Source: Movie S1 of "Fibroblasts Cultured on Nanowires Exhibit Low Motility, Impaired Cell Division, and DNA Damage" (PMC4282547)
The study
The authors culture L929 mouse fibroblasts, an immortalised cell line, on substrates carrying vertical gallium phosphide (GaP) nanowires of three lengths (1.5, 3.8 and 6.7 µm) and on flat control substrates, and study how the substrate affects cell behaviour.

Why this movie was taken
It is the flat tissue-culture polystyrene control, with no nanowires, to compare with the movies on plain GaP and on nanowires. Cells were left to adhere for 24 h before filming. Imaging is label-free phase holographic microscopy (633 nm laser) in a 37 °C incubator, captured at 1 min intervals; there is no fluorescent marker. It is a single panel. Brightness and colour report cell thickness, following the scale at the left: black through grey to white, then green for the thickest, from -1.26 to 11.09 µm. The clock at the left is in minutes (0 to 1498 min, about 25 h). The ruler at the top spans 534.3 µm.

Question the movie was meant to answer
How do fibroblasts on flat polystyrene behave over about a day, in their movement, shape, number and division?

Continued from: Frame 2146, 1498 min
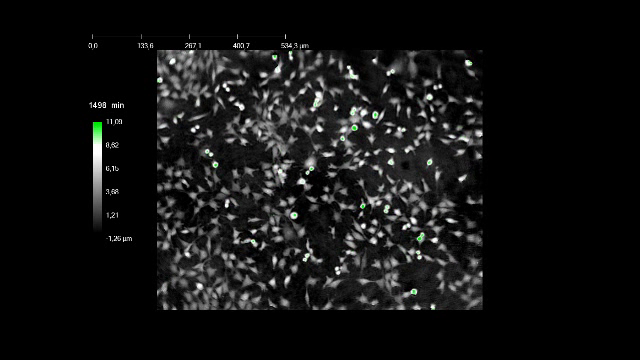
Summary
L929 fibroblasts grip adsorbed proteins on the polystyrene through integrins and crawl by actin protrusion and actomyosin contraction. For mitosis they round up, cleave, then rebuild adhesions and respread; in other cells CDK1-cyclin B1 triggers the adhesion loss (PMC9106588). Because thickness reports cell state, this label-free movie follows that cycle. At 0 min the population is sparse, about 125 cells with much bare plastic. Individual cells go from flat to round to two flattening daughters, often within about an hour or two (first clearly followed at 60-157 min). Division is unsynchronised but fluctuates: lulls near 190, 630-700 and 1312 min, and broad waves near 100, 1240-1270 and 1480-1498, including the lower-left doublets at 1267. Between divisions, cells extend processes, draw out tails and crawl slowly, so clusters loosen and merge. By 1498 min there are roughly 390 cells, polygonal or elongated, and many are still dividing.

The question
On flat polystyrene the fibroblasts adhere and spread, change shape repeatedly, shift locally and divide throughout the day. Number rises about threefold at a nearly steady exponential rate, an apparent doubling time near 15 h, though migration across the field edges could contribute. The row of four at 692 min and the doublets at 1267 and 1498 show division continuing. Open plastic remains at the end, so density-dependent arrest was not really tested. Cells that could be tracked for an hour moved a median of only 7-9 µm net, about one in twenty moved more than 25-30 µm, and this did not fall as the field filled; fast or dividing cells are under-represented. Death is poorly resolved, with one likely case at the right edge. Any effect of nanowires needs the companion movies; a later study of this cell line found cells immobile on sparse nanowire arrays but motile on polystyrene and plain GaP (PMC4686997).

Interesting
1. Mitotic duration varies widely. Most cells that could be followed go from round to dividing in about 15-40 min, but one right of centre stays round from about 264 to 417 min before it divides. Delayed chromosome alignment could hold the spindle checkpoint. I am confident of the variation, not the cause. A cell near the right edge, round from about 1055 min, instead becomes two-lobed, merges again and slides away by 1282, so prolonged rounding need not end in division. Test: image H2B and tubulin reporters, with and without an Mps1 inhibitor.

2. Respreading is uncoupled from cleavage. Some daughters flatten within an hour, whereas the tight right-hand patch stays partly compact at 1039 min and fans out by 1099. Crowding, retained retraction fibres or slow adhesion rebuilding could explain this; I am fairly sure of the difference. Test: image paxillin and actin, and vary density or integrin ligand.

3. Unusually large cells may be polyploid. Two split around 840-880 min and a broad upper-right one, flat since the start, rounds at 1204 and splits by 1234, whereas a giant lower-left one rounds from 680 to about 745 and respreads with no daughters. Clustered extra centrosomes would allow two-way division, as in other tetraploid cells (PMC3208627); failed cytokinesis could make such giants. This is tentative, since phase errors distort the tallest bodies. Test: label DNA and centrosomes and trace lineages.

